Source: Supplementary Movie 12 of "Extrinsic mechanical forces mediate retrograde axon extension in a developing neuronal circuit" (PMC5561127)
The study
The authors film the olfactory placode, a cluster of sensory neurons beside the brain, in living zebrafish embryos as it takes shape, and test how movement of the neurons' cell bodies relates to formation of their axons, which contact the brain surface.

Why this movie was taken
It tests the role of axon attachment to the brain. A wild-type embryo was injected with ngn1:gfp DNA, so only some early-born neurons are GFP-labelled (green). At about the 20-somite stage, the axon of one neuron was cut with a two-photon laser. Single panel, after a title card reading "Laser ablation of an axon during the lateral movement" (lateral means away from the brain). Magenta track: cell with the cut axon; white tracks: three neighbouring cells; magenta arrowhead: tip of the cut axon. The vertical dashed line is probably the brain surface, as in the paper's other images. Frames are probably 10 min apart; the printed clock ends at 240 min. No scale bar is visible in the frames supplied.

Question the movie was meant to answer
What do the cell body and the cut axon do after the cut, and how does the cell body's movement compare with that of its neighbours?

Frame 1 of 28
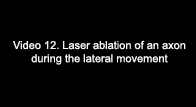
The olfactory placode is a cluster of young sensory neurons beside the brain, and its early-born members, which express ngn1, put down the first axonal link to the brain surface. Most axons are known to lengthen as a growth cone crawls away from a fairly stationary cell body. A placodal neuron could instead leave its axon tip anchored at the brain and spin out the shaft as its cell body moves laterally, away from the brain. The cell body might then crawl, be pushed or pulled by surrounding cells, or be pushed outward by its own growing axon, while an anchored axon under tension could act as a tether that holds it back.

Cutting one axon separates these options. If the cell body needs axonal attachment or pushing, it should fall behind its three uncut neighbours; if other forces move it, it should keep pace, and if the axon restrains it, it may speed up. Recoil of the cut end would suggest tension, and later extension would show that the neuron can regrow. Mosaic GFP makes single neurons traceable.

This opening frame is only the title card, announcing a cut during lateral movement, so it shows no cells and the neurons' state cannot yet be judged.

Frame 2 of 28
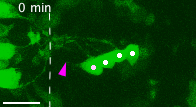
The clock starts with the cut neuron already separated from the brain but still embedded in its group. Its cell body lies closest to the brain in an oblique row of four touching GFP-filled neurons. A faint process tapers from its medial end and fades out near the arrowhead, short of the dashed line, so this is probably the stump left by the laser. The cell body is bright and compact, with no blebbing or loss of GFP, which suggests that its membrane resealed and the cell survived.

Thin axons still run from the row to the brain surface, probably belonging to the uncut neighbours, which makes them good controls. The labelled cells on the brain side, with fine processes of their own, are probably brain neurons.

With no frame from before the cut, recoil and axon tension cannot be judged. The contact between cell bodies also matters: if the cut cell keeps pace, its neighbours could be dragging it.

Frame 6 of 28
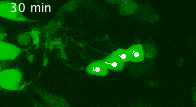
The cut neuron is moving laterally even though its axon was severed: over 30 minutes its cell body shifts away from the brain by about a fifth of its own length. The two outer neighbours move about as far, while the one beside it moves roughly twice as far. Most of the movement comes in one step between 10 and 20 minutes, shared by all four cells, in which the large brain neurons shift less than a third as far, so drift alone does not explain it. Over the whole 30 minutes, however, drift could supply up to half of the cut cell's small gain. This early evidence weakens the idea that an intact axon must push the cell body outward, and there is no sudden acceleration as from a released tether. The cells stay in contact, so surrounding forces or dragging by neighbours remain possible.

The cut cell's medial end has rounded up but keeps a fine process. At 10 minutes a bright spot lies near where its tip began, perhaps a swelling at the cut end. By 30 minutes the process curves toward the brain, which could be early regrowth or overlap with another axon. The neighbours' thin axons still run toward the brain.

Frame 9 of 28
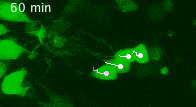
The cut neuron is now moving laterally as fast as its neighbours or slightly faster. After shifting sideways along the row with almost no lateral progress until 40 minutes, its cell body moves about two-fifths of its length away from the brain by 60 minutes. The neighbours' gains are about half to two-thirds as large. The brain neurons also shift laterally by nearly a fifth of that length, so much of the neighbours' gain and close to half of the cut cell's is probably tissue drift. Over the whole hour its displacement lies within the neighbours' range, so an attached axon is not needed to push it.

The cut cell also closes some of the gap to the cell ahead, which argues against simple towing by that cell. Forces from unlabelled cells behind it, or its own crawling, fit better. Loss of a tether could contribute, but the delay makes sudden release unlikely.

Its medial process has a free, slightly widened end at 40 minutes, clearly short of the brain. By 60 minutes a faint thread still ends at about the same distance from the brain while the cell body has moved away, so the process lengthens rather than being carried along whole. Fine axons from the neighbours still extend toward the brain.

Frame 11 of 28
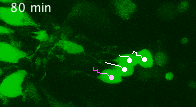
The cut neuron keeps moving laterally without an intact axon, covering about another fifth of its length in 20 minutes. This is slightly more than the adjacent neighbour and the outermost cell, while the third neighbour barely advances. The brain neurons make no net lateral shift meanwhile, so this advance is not drift. Over 80 minutes, the cut cell has now matched its fastest neighbour and passed the other two, so pushing by a brain-attached axon is not required. Slightly more than half of its advance comes in the first 10 minutes, when all four cells move together, which points to a shared force from surrounding tissue or contact within the group. The row's sideways shift is echoed by the brain neurons and is probably tissue drift.

A faint thread still leads medially from the cut cell, ending no farther from the brain although the cell body has advanced, so the process is now about one and a half cell lengths long. The advance of the cell body accounts for most of this lengthening, though slow growth at the tip may add to it.

A spindle-shaped labelled cell also becomes distinct near the brain, probably by entering the focal plane.

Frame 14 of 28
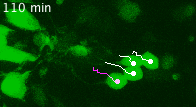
The cut neuron keeps pace with its group, moving laterally by about a quarter of its length in 30 minutes, but much of this shift is probably tissue or embryo drift. Brain neurons and labelled cells outside the row shift the same way by a similar amount, so this interval is weaker evidence for active migration than the earlier ones. The adjacent neighbour goes further and pulls slightly ahead. The two outer cells stall in the last 10 minutes while the cut cell and this neighbour continue, so the row does not move as a rigid block. Over 110 minutes the cut cell trails only that neighbour, still showing no sign of needing axonal pushing.

Its cell body becomes rounder as their contact narrows, which argues against strong stretching by the neighbour. The faint medial thread now traces a longer, curved path toward the brain, favouring a lengthening process over a stump carried along. Its bend suggests little tension, but regrowth and retrograde extension, with the tip held while the cell body moves away, remain unseparated.

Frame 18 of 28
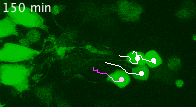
The lateral movement is fading across the group. The cut neuron advances by only about a fifth of its length, all in the first 20 minutes, then stalls. The two outer neighbours also stop making steady lateral progress, and nearby labelled cells shift by a similar amount, so much of its gain is probably drift. Only the adjacent neighbour goes clearly further, by about two-fifths of its length. The stall therefore looks shared rather than caused by the cut: over 150 minutes the cut neuron still trails only that neighbour.

A gap now separates these two cell bodies, at least in this focal plane, so their contact has loosened and the neighbour is not visibly towing it.

The cut neuron keeps a bent medial process, with a faint widening farther along that could be a growth cone. It shows no clear net advance and does not visibly reach the brain, so regrowth remains unproven. The spindle-shaped "cell" I described earlier now looks like a thin, branching process; it may be a growth cone or a cell leaving focus.

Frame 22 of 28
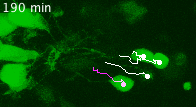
The cut neuron now stops gaining lateral ground while its neighbours creep on. After a small shift in the first 10 minutes it slips back slightly and holds, ending only about a tenth of its length farther out; the three neighbours gain about a quarter. The brain neurons do not move laterally in this interval, so drift of the whole embryo does not explain the neighbours' gain. A labelled cell beyond the group moves outward at least as far, so tissue on the placode side may be moving with them. This late lag could mean that an attached axon helps at the end, but over 190 minutes the cut cell still exceeds both outer neighbours, so lateral movement does not depend on attachment.

The adjacent neighbour dims and shrinks to a faint patch, probably leaving the focal plane, making its position less reliable.

The cut cell tapers again toward its medial process, now traceable as a thin thread bending toward the brain. Faint branches at its far end suggest an exploring growth cone, strengthening the case for regrowth, although no contact with the brain is visible.

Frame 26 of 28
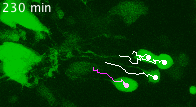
The group's lateral movement is now slow, and the cut neuron is still lagging: it gains about an eighth of its length, in one small step after 210 minutes followed by a slight slip back. The two outer neighbours gain about a fifth and the adjacent one about a third. The brain neurons shift at least as far as the cut cell, and a labelled cell beyond the group about a quarter, so its small gain is probably tissue drift. The late lag leaves room for a modest contribution from axon attachment, but over 230 minutes the cut cell still slightly exceeds both outer neighbours, so the main movement did not require it.

The adjacent neighbour brightens again, suggesting that it had only drifted out of focus, so part of its apparent jump may be refocusing.

The cut cell remains tapered toward the brain. Its thread hooks at 200 minutes, then dims and runs straighter, with its far end lost beside an out-of-focus labelled cell. Advance, retraction and loss of focus therefore cannot be told apart, and no reattachment is visible. Branched axon endings already crowd the brain surface, and thin axons from the uncut neurons still reach toward it.

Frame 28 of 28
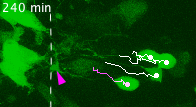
The cut neuron appears to have regrown its axon to the brain surface while its cell body ended up as far lateral as its two outer neighbours. The arrowhead marks a triangular, finely branched ending beside the dashed line, probably a growth cone, with a thread running back toward the cell body that grows faint over its last stretch. The cut process was only about half a cell length long at the start and now spans well over two. The cell body's displacement accounts for most of that gain, as in retrograde extension, but the tip also ends nearer the brain than the stump did, so it must have advanced as well. Branched endings already occupied this spot at 230 minutes, so the moment of arrival is unknown and part of the triangle could belong to another axon. Contact with the brain is plausible but unproven.

All four cell bodies barely move in this interval. Over 240 minutes the cut cell travels about 1.4 of its lengths, or roughly 0.9 relative to the brain neurons, roughly matching both outer neighbours and trailing the adjacent one. Lateral movement therefore did not need continuous axonal attachment, which favours outside forces or the cell's own crawling, though this is one neuron.

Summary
Early placodal neurons move laterally while their axons stay attached to the brain and lengthen by retrograde extension (PMC11666240). This movie tests whether the movement needs that link. At 0 min the cut neuron's cell body looked healthy, with a short stump, beside three uncut neighbours whose thin axons ran toward the brain. It moved laterally with them, mostly in shared steps, at 10–20 and 60–70 min among others. By 110 min it had outrun both outer neighbours and trailed only the adjacent one. Movement slowed after about 130 min; from 150 min the cut cell lagged slightly. Meanwhile its fine medial process grew from about half a cell length to nearly two by 190 min, mainly because the cell body moved away from a free tip that stayed at about the same distance from the brain surface. By 240 min a branched, triangular ending, probably its growth cone, lay at that surface. The cut cell had then moved about 1.4 cell lengths, much like the outer neighbours. About a third or more of this was probably tissue drift, since labelled brain neurons also shifted laterally, especially at 30–60 and 80–150 min. Forces from surrounding tissue, or the cell's own crawling, could therefore move cell bodies without a continuous axonal attachment.

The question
After the cut, the cell body kept moving laterally and the axon probably regrew. The cell body kept pace through frame 14, and frames 7, 13 and 22 show a free axon end short of the brain; between 60 and 80 min it advanced while the brain neurons made no net lateral shift. Frame 28 shows final displacement close to both outer neighbours, though about a third below the adjacent one, and the apparent axon ending at the brain surface. The movie answers clearly that this neuron moved without an intact axon, but only partly how axon and movement are related. It has one cut cell, no frame from before the cut, drift, and a faint thread that cannot be traced throughout. It does not identify the driving force.

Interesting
First, the neurons rearranged as they moved: the touching row loosened, leaving the cut cell apart while the outer pair stayed together. Contacts may be weak and movement partly individual. I am fairly confident of the separation, less of its cause, since focus varied. Volumetric imaging with a membrane marker, and cadherin disruption in single cells, would test this.

Second, the process of the cut cell lengthened although its tip was free, with the tip staying put while the cell body left. Adhesion to nearby tissue might hold the tip, so that even a cut axon is drawn out from behind; slow tip growth that offsets drift would look similar. Confidence is moderate, because the far end is faint. Labelling the growth cone and tracking it against marked brain cells would separate these. The small late lag of the cell body, from about 150 min, is not clearly linked to this lengthening, which was slow until the last frames.

Third, the new axon ended at the brain surface near the neighbours' axons, but its thread ran visibly apart from theirs over much of the way. Shared guidance cues are therefore a likelier explanation than following their shafts. Regrowth is likely, its route less certain. Cutting the neighbours' axons too, with two-colour labelling, would test whether they guide it.

